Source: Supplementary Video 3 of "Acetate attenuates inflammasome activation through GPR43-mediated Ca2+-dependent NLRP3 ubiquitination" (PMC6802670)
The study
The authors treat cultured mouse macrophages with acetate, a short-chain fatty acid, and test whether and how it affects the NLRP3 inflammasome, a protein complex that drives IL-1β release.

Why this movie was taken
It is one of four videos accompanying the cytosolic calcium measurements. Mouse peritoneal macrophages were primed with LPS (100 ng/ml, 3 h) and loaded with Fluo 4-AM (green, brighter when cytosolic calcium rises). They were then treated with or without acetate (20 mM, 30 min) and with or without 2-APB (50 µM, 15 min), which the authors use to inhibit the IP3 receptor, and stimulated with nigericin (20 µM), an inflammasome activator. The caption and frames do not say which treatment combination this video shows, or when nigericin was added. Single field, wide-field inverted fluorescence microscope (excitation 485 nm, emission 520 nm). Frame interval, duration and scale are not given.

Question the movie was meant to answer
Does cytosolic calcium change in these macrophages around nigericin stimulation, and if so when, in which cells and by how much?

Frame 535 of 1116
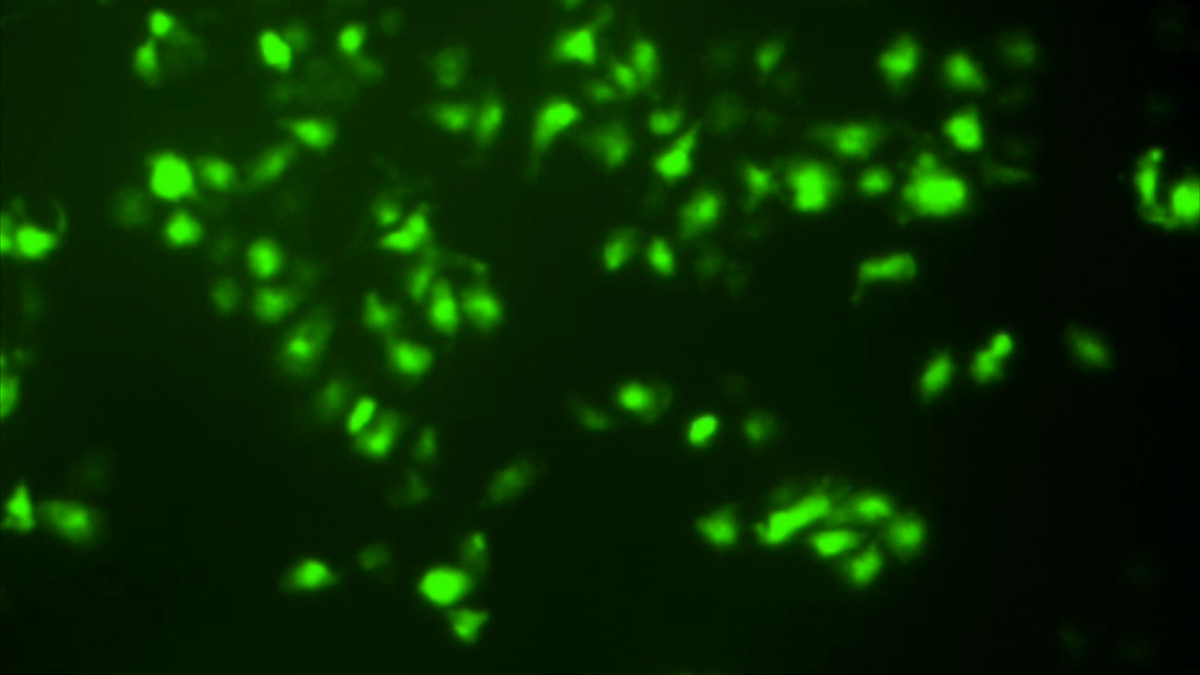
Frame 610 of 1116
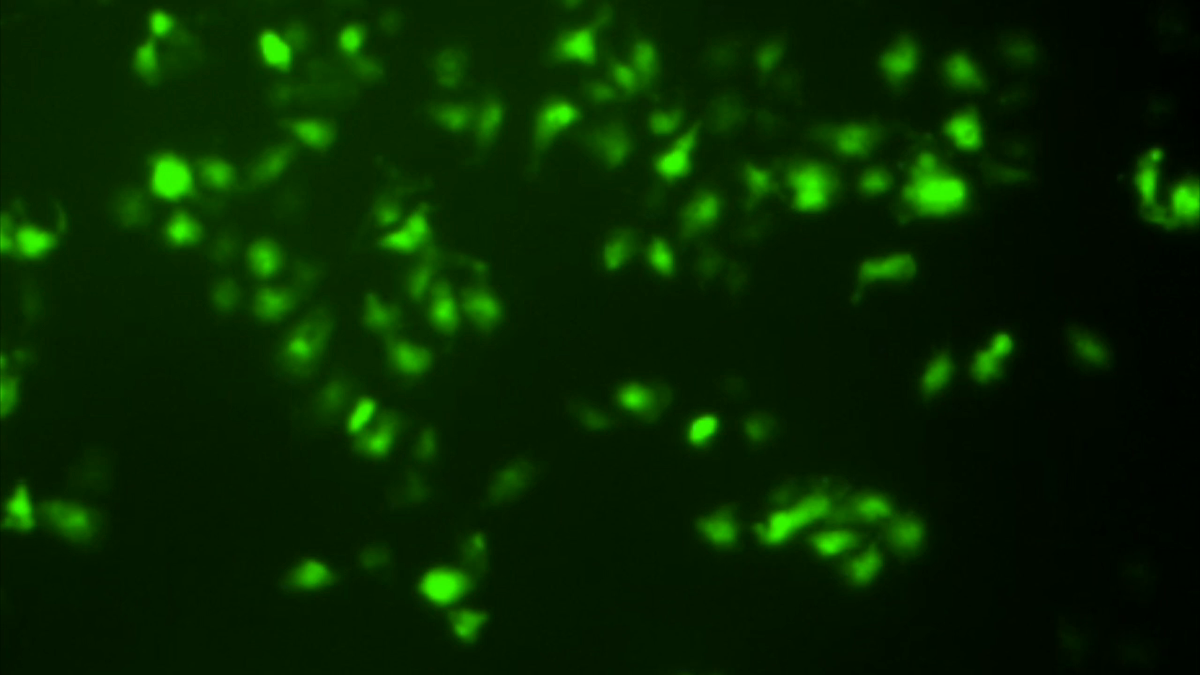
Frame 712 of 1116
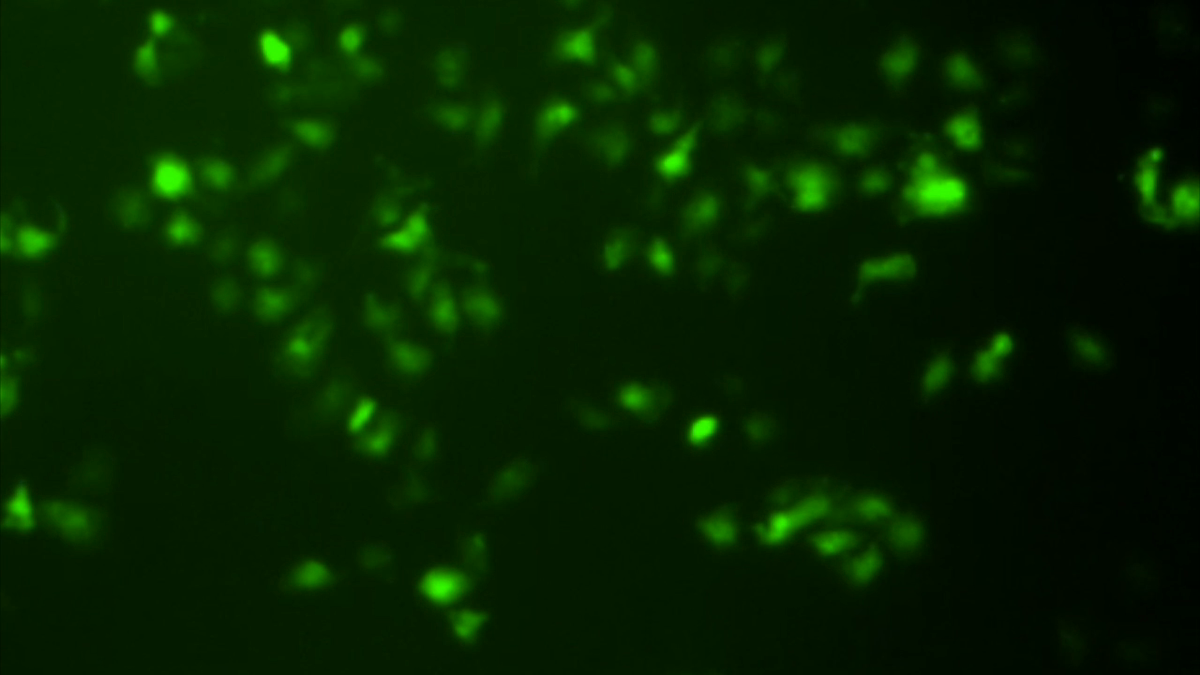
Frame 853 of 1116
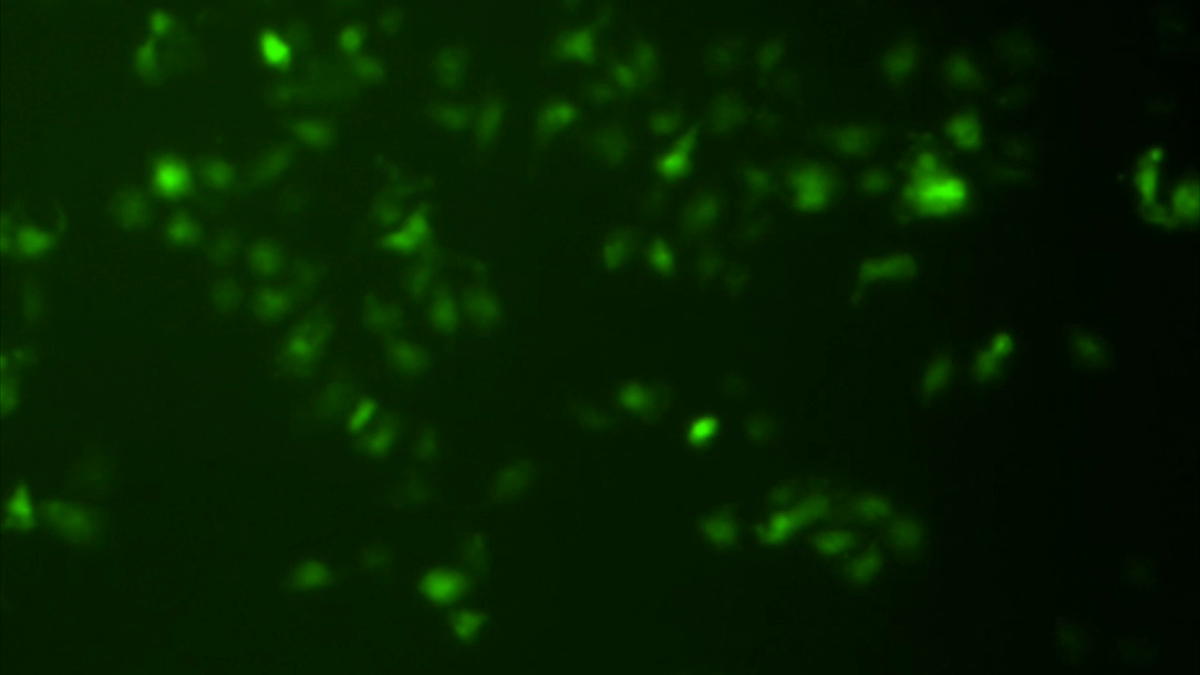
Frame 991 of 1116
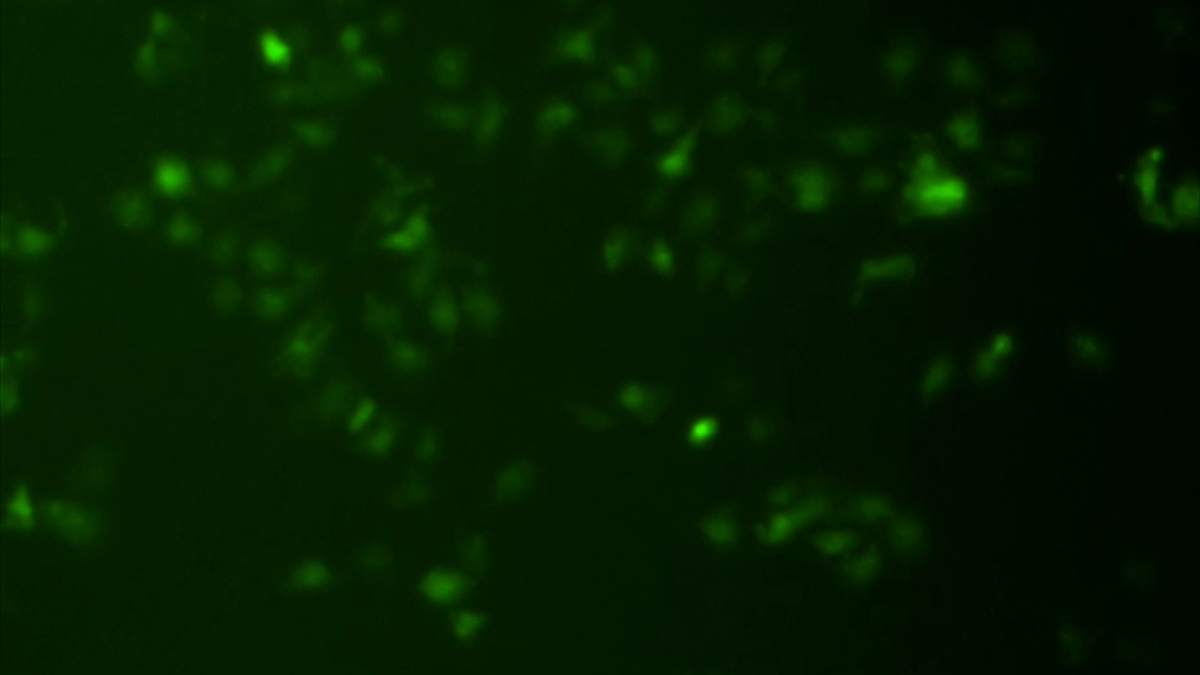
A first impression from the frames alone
A small minority of cells keeps most of its Fluo-4 signal while touching or nearby cells lose nearly all of it. Seen: the compact cell and its neighbour start similarly bright, but by about frame 610 the neighbour is nearly gone while the compact cell stays bright to frame 1102. A handful of other cells form the same bright tail. They share focus, illumination and medium with faded neighbours, so bleaching or a uniform drug effect does not explain the split. Inference: these cells may have weaker nigericin-driven membrane leak, less dye export, a failed or delayed inflammasome/gasdermin step, or may not be macrophages at all. Peritoneal preparations can contain lymphocytes, mast cells and granulocytes, and the compact cell is small. The notes treat these cells as late members of one distribution; whether they form a separate class has not been tested.

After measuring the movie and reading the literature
A few macrophages lose their dye more slowly
After nigericin, 3 of 79 dye-loaded macrophages look as if they barely fade; image clipping exaggerates this, and they really lose about 55-80% of their peak signal, but more slowly than almost all other cells.

The first reader saw a handful of macrophages still bright at the end of a nigericin movie and proposed that they resist leak or are another cell type. The bright tail is real: 3 of 79 measured cells end at 56-71% of their apparent peak, against a median of 13%. The compact cell's faded neighbour ends at 6%.

Nothing in the movie can test the cause: there is no permeability marker, lineage stain or export blocker. What can be tested is how large the difference is. Almost every cell clips (97%), and these three stay clipped until frames 783-941. I therefore followed dimmer edge pixels that never clip. By that measure the three keep 26%, 26% and 40% of peak, against 8% for the median and 3% for the neighbour, and 0 of 78 cells keep more than half. The edge method agrees with cores in unclipped cells from the other three movies (median ratios 1.07-1.17), including those that truly retain signal. Within the compact cell, bright pixels seem to fade at 0.71 per thousand frames while its faint ones fade at 2.33; ordinary cells show one rate throughout. Clipping therefore exaggerates the split.

It does not create it. Against the signal before nigericin, the edges end at 71%, 97% and 112%, with a median of 20%. Matched to their own peak, the three are among the four slowest of 74 cells over the next 100-500 frames, at less than half the median rate at first. At frames 853-951 they fade at the field's median rate, but by then the other cells have slowed.

Whether they form a class is unsettled. Core retention prefers one broad group; edge retention weakly prefers two, with or without faint smears, and intermediate cells exist. Later peaking explains part of retention (rho 0.64), but one of the three peaks at the median time. Onset, start brightness, position and size do not predict retention. Two cells are small, while the third is among the largest.

Haze builds between cells as they dim, which suggests dye leaving cells; that is inference. Retention is uneven in all three other movies, with one field per arm, so treatment effects cannot be read from it.

The paper shows Fmax-F0 bars and one representative curve per arm (Fig. 4e,f). PMC5682879 already describes individual macrophages losing cytosolic fluorescence in pyroptosis. Verdict: an ordinary but real slow tail, exaggerated by clipping; a distinct resistant type is neither shown nor excluded.

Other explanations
(1) A separate resistant class (weaker leak, stalled inflammasome or gasdermin step), about 15%. For: 3 of 74 among the four slowest when matched to own peak; weak BIC preference for two groups; end signal near start. Against: 2.3-4.9 BIC units with 3 cells is weak, one Gaussian in cores, intermediate cells at 0.31, 0.26, 0.24, 0.21 on edges. In unclipped cells, one group is preferred in the acetate and LPS-only movies (162.1 vs 162.7; 80.8 vs 85.7), two in LPS + 2-APB (64.8 vs 22.5).
(2) Non-macrophage contaminants, about 10%. For: compact cell 332 px, below the 5th percentile of 393; upper-left 515. Against: the large cell is 1454 px, above the 90th percentile; area does not predict retention (rho -0.15, p=0.18). No marker.
(3) Pure clipping with no real difference, about 5%: disfavoured by edge rates and end/start.
(4) Uniform bleaching or drug effect as cause of the split: disfavoured; nearby cells differ and position does not matter (p=0.29, 0.65). A shared bleaching component is not excluded.
(5) Spread between neighbours: nearest neighbours no more alike than shuffled (p=0.67).
(6) More dye at start: start brightness does not predict retention (rho 0.04).

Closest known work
Nearest opened: PMC5682879 (passages). Same: time-lapse of individual mouse macrophages losing cytosolic fluorescence during pyroptosis, with pore formation and lysis separable. Differs: RodTox/NLRC4 trigger, GFP and Sytox; curves shown as means aligned to dye entry. Left as new: only the slow Fluo-4 loss of 3 of 79 cells after nigericin with acetate and 2-APB, cause unknown.
PMC5399176 (passages). Same: Fluo-4 in LPS-primed macrophages, notes bulk assays hide subpopulations. Differs: J774A.1, ATP in the Fluo-4 figure, mean of 30 cells; no retained minority found in the passages read.
PMC13139490 (passages): single-cell ASC-speck lifetime differs by trigger including nigericin; specks, not dye.
PMC10117957, PMC8511454 (listing only): uncoupled pyroptosis; neutrophils resisting pyroptosis. Leads only.

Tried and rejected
First segmentation merged and missed cells; replaced by discs. End values including black frames discarded. Core late rates made the compact cell look 2-3 times slower; clipping. My first reading, that the split is mostly an illusion and that faint smears drive the two-group fit, was too strong: removing smears leaves a weak preference for two. Not predictive: start brightness, onset, position, area, neighbours. Real-time rates impossible: interval unknown.

